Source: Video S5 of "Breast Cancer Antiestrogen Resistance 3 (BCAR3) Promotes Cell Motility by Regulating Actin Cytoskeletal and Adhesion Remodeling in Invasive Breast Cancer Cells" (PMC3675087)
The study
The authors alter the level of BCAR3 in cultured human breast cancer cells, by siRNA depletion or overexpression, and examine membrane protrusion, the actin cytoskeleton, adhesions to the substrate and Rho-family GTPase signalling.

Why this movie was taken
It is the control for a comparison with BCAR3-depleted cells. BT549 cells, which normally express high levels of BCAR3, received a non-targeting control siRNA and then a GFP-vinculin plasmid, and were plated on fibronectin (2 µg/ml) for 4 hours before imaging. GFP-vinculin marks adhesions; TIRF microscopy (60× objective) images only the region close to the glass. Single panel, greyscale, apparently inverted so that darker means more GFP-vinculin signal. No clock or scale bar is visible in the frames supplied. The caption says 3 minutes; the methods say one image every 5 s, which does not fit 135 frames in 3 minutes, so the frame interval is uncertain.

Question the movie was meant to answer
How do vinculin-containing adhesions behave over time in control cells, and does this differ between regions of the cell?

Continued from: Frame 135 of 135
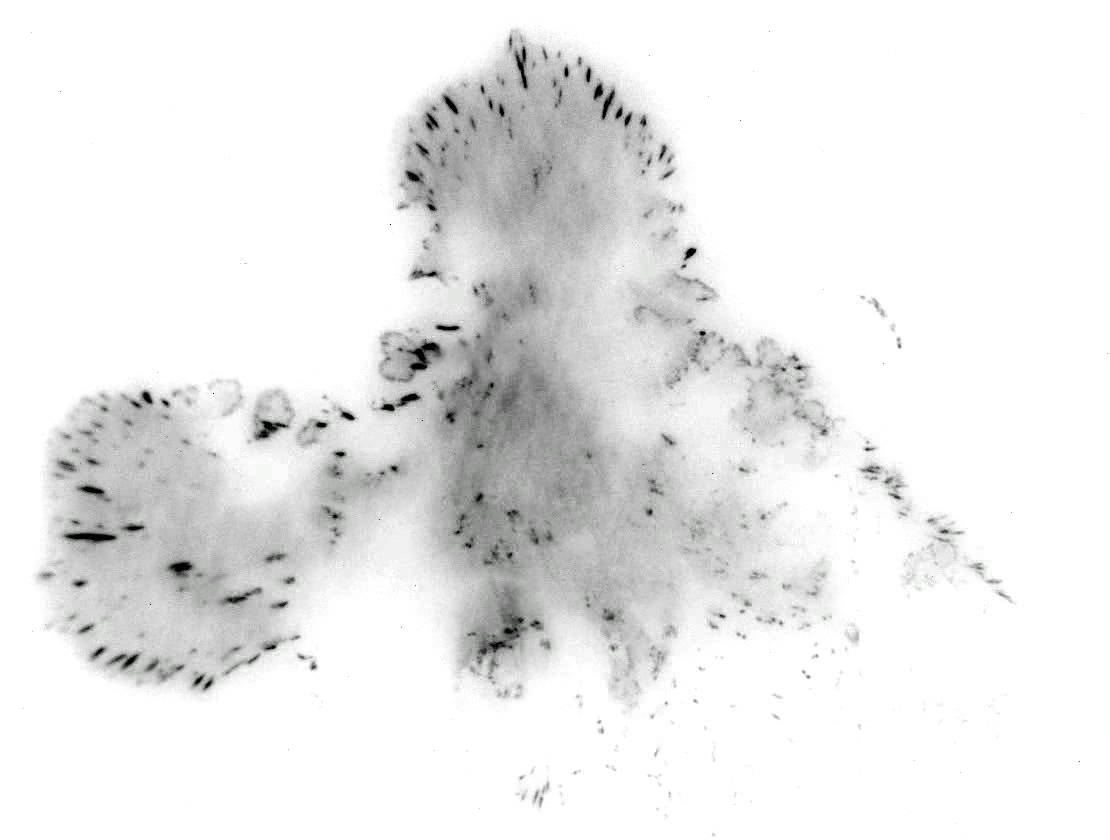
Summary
The cell couples integrins on fibronectin to actin. Vinculin reinforces links that bear load, while actin assembly probably pushes membrane past sites that stay fixed. The frame interval is uncertain: 135 frames last about 11 minutes at 5 s per frame, or 3 minutes by the caption.

In frames 1-35, both lobes protruded, the upper lobe unevenly after frame 18 as one shoulder advanced and the other pulled back. By frame 69, the side lobe's advance had almost ended, while the upper lobe had pushed out a peak; the shoulder beside it went through protrusion-retraction cycles (crests near frames 35 and 87). Adhesions behind both fronts gained vinculin without sliding inward. By frame 103, the fronts were lined with strong adhesions and gained little ground.

Older adhesions farther inside weakened: the upper lobe's central cluster faded to a weak remnant by about frame 86, and large inner side-lobe adhesions lost roughly a third of their vinculin signal or more by frame 135. Small fans opened along the concave margin and shoulders from about frame 26 and took over most activity after frame 69. Several persisted. A diffuse shoulder patch that built up in frames 1-50 lost its inner part by frame 60, and the inward-spreading fan behind the upper lobe lost about half of its diffuse signal after frame 120.

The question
This movie answers the regional part clearly and the dynamics only partly. Adhesions at the lobe fronts strengthen and persist, best seen near the side lobe's outer rim (one long adhesion gains several-fold, frames 1-103) and at the upper lobe's peak (69-135). Inner-lobe adhesions slowly lose vinculin (compare 1 with 135). Concave-margin plaques last but are reshaped as fans open around them. Fan contacts vary: the far-flank and inward-spreading fans thin within tens of frames, while the concave-margin and far-shoulder fans last. Adhesions along the tapering margin start weak but persist and strengthen, by about 40% between frames 52 and 120. Low vinculin content therefore does not by itself mean rapid turnover.

Exact lifetimes need a reliable frame interval and tracking. One control cell, possibly touching a neighbour, cannot show what BCAR3 does.

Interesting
1. Small rounded fans with vinculin-dotted rims open beside established plaques (35-135). Plaques might promote local Rac activity and actin assembly, or the fans might be blebs settling on the glass. I am confident of the association, unsure of the cause. Test with actin, membrane and Rac reporters, plus Rac or Arp2/3 inhibition.

2. Vinculin falls in inner side-lobe adhesions as front adhesions gain it (1-135). Tension may shift toward the front, or older adhesions may disassemble independently. Gain at the front argues against bleaching alone. I am fairly sure of the pattern, unsure of the link. Test with traction force microscopy or a vinculin tension sensor, and brief myosin inhibition.

3. The fan behind the upper lobe appears by about frame 80, spreads inward until 120, then loses diffuse signal faster than its dotted rim. Ventral membrane may attach, then lift between rim contacts. Alternatively, it may be an adhesive actin wave, which in other cells recruits vinculin on the underside and then dissolves (PMC3206032). My confidence is moderate, since TIRF signal also depends on vinculin concentration. Test with membrane and actin markers and interference reflection microscopy.

